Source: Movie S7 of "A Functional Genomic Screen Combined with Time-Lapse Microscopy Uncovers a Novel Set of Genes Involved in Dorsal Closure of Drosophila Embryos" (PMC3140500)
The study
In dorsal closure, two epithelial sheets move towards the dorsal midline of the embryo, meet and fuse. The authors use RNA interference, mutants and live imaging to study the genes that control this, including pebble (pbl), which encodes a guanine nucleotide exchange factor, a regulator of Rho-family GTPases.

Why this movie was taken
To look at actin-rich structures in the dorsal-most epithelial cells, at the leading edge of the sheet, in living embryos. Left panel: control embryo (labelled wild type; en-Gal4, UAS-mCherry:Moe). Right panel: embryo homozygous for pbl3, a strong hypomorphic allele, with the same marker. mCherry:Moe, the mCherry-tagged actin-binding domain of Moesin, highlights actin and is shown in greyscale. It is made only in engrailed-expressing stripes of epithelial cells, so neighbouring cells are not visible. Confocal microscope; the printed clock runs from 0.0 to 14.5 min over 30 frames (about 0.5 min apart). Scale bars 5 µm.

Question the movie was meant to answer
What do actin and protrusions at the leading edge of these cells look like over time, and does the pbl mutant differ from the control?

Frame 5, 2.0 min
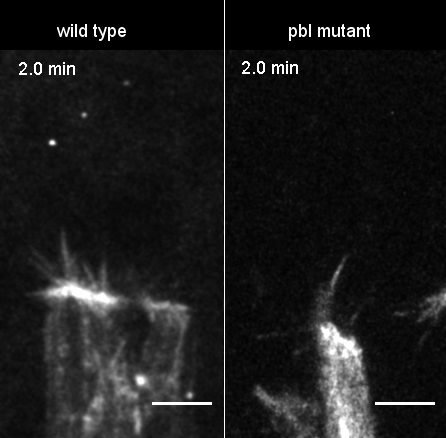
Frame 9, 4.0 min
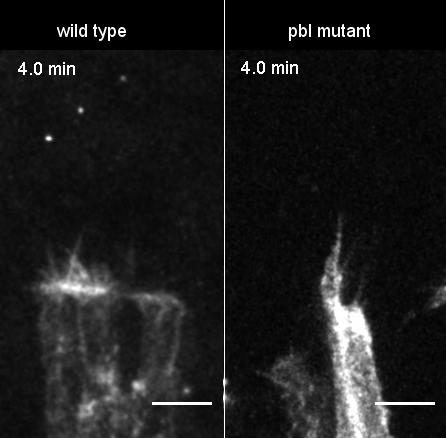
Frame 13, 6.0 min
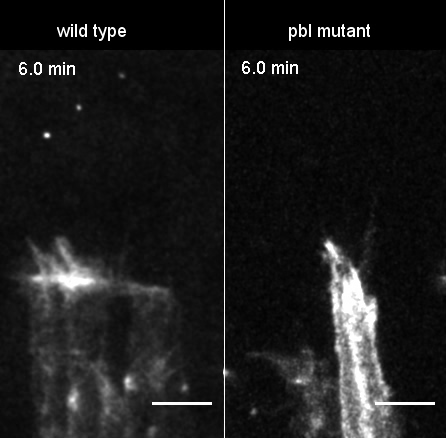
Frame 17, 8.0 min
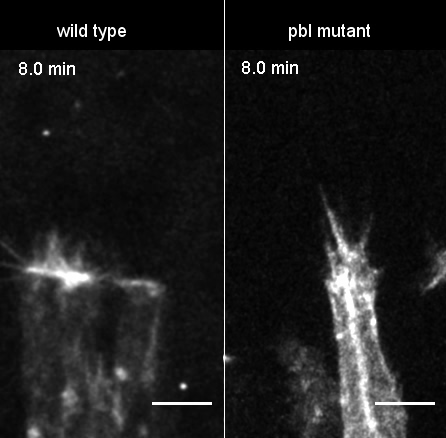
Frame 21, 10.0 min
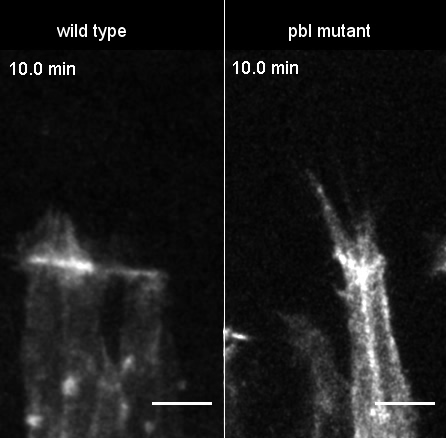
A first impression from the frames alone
Mutant front makes few, very long, branched processes and no lasting edge-wide actin band. Seen: mutant processes reach about 6 µm at 2.0 min, about 10 µm at 11.5 min and 8-10 µm at 14.5 min. The control keeps a straight band with dense filopodia of 3-5 µm. Established: Pebble/Ect2 activates Rho1, which supports contractile actomyosin. Inference: with the cable weak, filopodia and lamellae may draw on more of the actin pool, or tension may no longer limit their length. Large cells after failed cytokinesis are a rival cause. There is one stripe per genotype.

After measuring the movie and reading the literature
Pebble mutant edge grows overlong protrusions, already published
In one stripe of skin cells from a fly embryo lacking normal pebble function, the front edge makes processes about twice as long as in the one control stripe, a difference the source paper already measured and reported.

The tests that would decide the cause, a Rho1 or myosin reporter, epidermal rescue and a size-matched cytokinesis mutant, cannot be run on these movies. What can be tested is the phenotype, in one stripe per genotype.

The leading-edge cells of this pbl3 stripe make unusually long processes. Counted in a sector ahead of the edge, something reaches 6 µm in 12 of 12 mutant frames, while nothing reaches 5 µm in 9 control frames. Traced tips reach 10.5 µm at frame 24; control filopodia stop at about 4.3 µm, early and late. The mutant panel is brighter, so I dimmed it to control-like brightness and noise. Long peaks of 5 µm or more remain in 9 of 12 frames at the control's lowest noise and 6 of 12 at its highest. My earlier, gentler dimming test was inadequate and is withdrawn. Forks are visible in frames 7 and 27-30.

Two parts of the reader's wording fail or weaken. The processes are not few: 2-4 per mutant stripe against 2-5 in the control, on a front only 3-5 µm wide. The band is reduced only relative to the body: ratio 1.3 against 4.0. In absolute grey levels the mutant edge is not dimmer (107-224 against 89-122), and gain is not stated. A short band appears in frames 27-29, and the paper's phalloidin images show a thinner but continuous cable.

The source paper already reports the main result: filopodia 7.1±1.7 (n=52) against 4.8±1.4 µm (n=58), larger lamellipodia, weak edge actin, citing this movie, with its frames in Figure 10. It proposes that Pebble activates Rho1, because Rho1 mutants look alike and Rac loss removes protrusions. The Rho1 part of the reader's explanation is thus published; the cause remains inferred.

The reader's extra step, that a weak cable frees actin or tension, is untested. Steppke mutants lose edge F-actin yet make fewer filopodia, and short stop mutants make 10 µm extensions with normal filopodial length.

Large cells from earlier failed cytokinesis and a difference in stage or position, since the mutant front advances about 11 µm against 4 µm, remain open. The paper's larger samples make mismatch unlikely to explain everything. The other movies opened cannot show mutant filopodia. This is a real but already published phenotype.

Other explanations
1. Large cells after failed cytokinesis (about 25% as main cause, probably contributory). For: stated larger epithelial cells; fan-shaped cells in S6, Fig 9, Fig 11B. Against: no size-matched test either way; size alone does not obviously lower edge/body ratio.
2. Stage or position mismatch of the chosen stripes (about 15% as main cause of the 10 µm extremes). For: mutant front moves about 2.5 times faster and is 3-5 µm wide; mutant edges are pulled to points. Against: paper's larger samples go the same way, though per-embryo numbers are not given; Fig 4B shows closure height falling at a similar rate in pbl3 and control (one embryo each).
3. Display scaling and noise (about 5% as main cause of the length difference; about 35% that it materially exaggerates the band difference). For: strict matching loses the long peaks in 3 of 12 frames at SD 2 and 6 of 12 at SD 4; absolute edge signal is not lower. Against: control has none at 5 µm even in its low-noise frames 22 and 26.
4. Stretching under amnioserosa pull rather than outgrowth (about 5%). For: stretched epithelium. Against: processes point several ways and change within 0.5-1 min.

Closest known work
Nearest: PMC3140500 (source, opened): same phenotype, same movie, larger n. Left as new: only that the count per stripe is similar to control and that absolute edge signal is not lower, both from one stripe, so no claim.
PMC5339884 (opened in passages): shot mutants, extensions to 10 µm faint in actin; filopodia length unchanged, number reduced. Different cause.
PMC7665897 (opened in passages): step mutants lose edge F-actin and have fewer filopodia (0.63 against 2.20 per 10 µm). Opposite protrusion effect.
PMC9102720 (opened in passages): formin mutants measured in en-Gal4 stripes, no significant difference reported in filopodia number or length.
Rho1 loss with weak actin and excessive filopodia is known to me only through the source paper; primary paper not found or read.

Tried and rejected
Automatic segmentation failed: it broke the dim control body and absorbed thick mutant processes. First dimming test did not reproduce control noise and is withdrawn; replaced by a check, which weakens but does not remove the length difference. Unrestricted contour counts replaced by sector-limited counts; the isolated control peak at 10 µm in frame 26 lies beyond the 9 µm range of the recount. S4 ridge CV 0.49-0.75 mutant, 0.30-0.54 control over five times: crude, different marker, and by 92 min the mutant ridge is as bright as control. No gross splice or repeated frame was evident in frame differences; display jumps at frames 27-28.

